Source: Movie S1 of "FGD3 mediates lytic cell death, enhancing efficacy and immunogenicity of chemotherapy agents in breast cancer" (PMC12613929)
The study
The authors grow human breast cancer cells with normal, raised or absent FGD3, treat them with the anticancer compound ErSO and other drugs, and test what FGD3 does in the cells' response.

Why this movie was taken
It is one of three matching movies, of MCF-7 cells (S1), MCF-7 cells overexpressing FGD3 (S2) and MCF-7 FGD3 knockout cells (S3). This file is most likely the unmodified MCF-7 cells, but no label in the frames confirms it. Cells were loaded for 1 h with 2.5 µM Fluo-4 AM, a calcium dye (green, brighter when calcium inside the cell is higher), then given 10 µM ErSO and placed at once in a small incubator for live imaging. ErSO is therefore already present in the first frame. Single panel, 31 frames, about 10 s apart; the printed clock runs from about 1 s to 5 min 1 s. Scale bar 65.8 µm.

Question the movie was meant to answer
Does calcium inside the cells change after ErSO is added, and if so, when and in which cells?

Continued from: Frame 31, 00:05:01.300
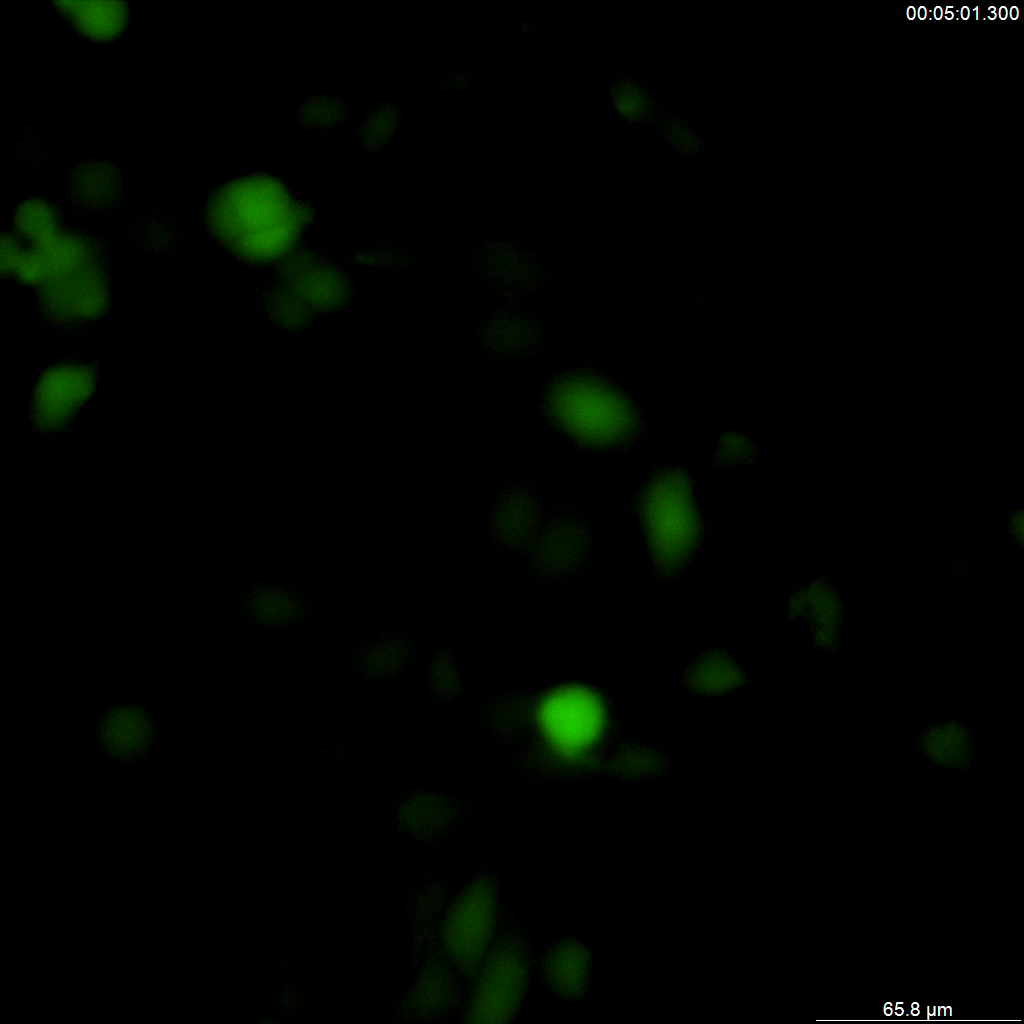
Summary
Resting cells keep cytosolic calcium low with SERCA and plasma-membrane pumps. In other work, oestrogen receptor α, engaged by oestrogen or by BHPI, a relative of ErSO, drives phospholipase Cγ to open IP3 receptors, so endoplasmic reticulum calcium flows into the cytosol (PMC6013567); killing by ErSO also needs TRPM4 (PMC11869136).

Here, MCF-7-line cells, unmodified or FGD3-overexpressing (the file does not settle which), start dim in Fluo-4 at 0:01, except one rounded cell. The signal rises within about 10 s, and about three-quarters of the cells that ever light up are visible by 0:41, each with its own delay. Clearance then gains on supply: an angular cell near the right edge fades between 0:51 and 1:21, others follow, and by 3:01 well over half the cells are below 40% of their own peak. The large upper-left cluster and the cell at the top-left edge instead keep brightening until about 2:20–2:30, then lose roughly 40–50% of their signal by 5:01.

From about 2:30, a dozen or more cells rise again, weakly or clearly, while others fall. By 5:01 many are nearly steady, most still above their starting signal. No cell clearly swells or lyses, so any death step lies beyond this recording.

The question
The movie answers it partly. Calcium very probably rises: cells near or below detection at 0:01 are clearly visible by 0:41, and individual cells then fall and rise on separate courses, which lamp or focus changes alone cannot explain. First rises begin by 0:11, most others within about a minute, and one cell near the top first appears after 2:30. Nearly every visible cell responds, but the responding fraction is unknown because undetected cells cannot be counted.

The frames at 0:01, 0:41, 1:21, 2:21 and 3:01 show the rise and recovery best. Without pre-drug or vehicle recordings, ErSO is the likely but unproven cause. Fluo-4 cannot give absolute calcium or separate store release from entry. In the paper's two companion recordings, the signal also starts near dark, but total signal climbs for all five minutes in one and until about 2:30 in the other, with less decline than here. One unlabelled field per line cannot assign that difference to FGD3.

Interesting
Adjacent cells can keep separate timing. In the central pair, the left cell leads at 0:41, but the right has caught up by 1:21. Coupling is probably weak there, with receptor level or store filling setting each delay. The mismatch is clear, the cause a guess; dye-transfer assays and single-cell receptor staining after imaging would test it.

Some cells rise twice. The cell just below the left-edge cluster is bright at 0:41, dim at 3:01 and bright again at 5:01. The cell left of the central pair vanishes by 1:51 and returns by 3:01, so it had kept its dye. Refilled stores or store-operated entry could explain this. I am fairly sure of the rises, though slow drift could affect focus. Calcium-free medium, entry blockers and an endoplasmic-reticulum calcium sensor would separate these explanations.

Duration varies by neighbourhood: the upper-left clusters peak late while cells toward the right edge peak early, and nearest neighbours differ in peak time by about 33 s on average, against about 55 s if times were shuffled among cells. Cell contact might prolong supply, or drug might arrive unevenly, but focus, dye loading or overlapping blur could contribute. I am fairly confident of the pattern and unsure of the cause. Ratiometric imaging across controlled plating densities would test it.

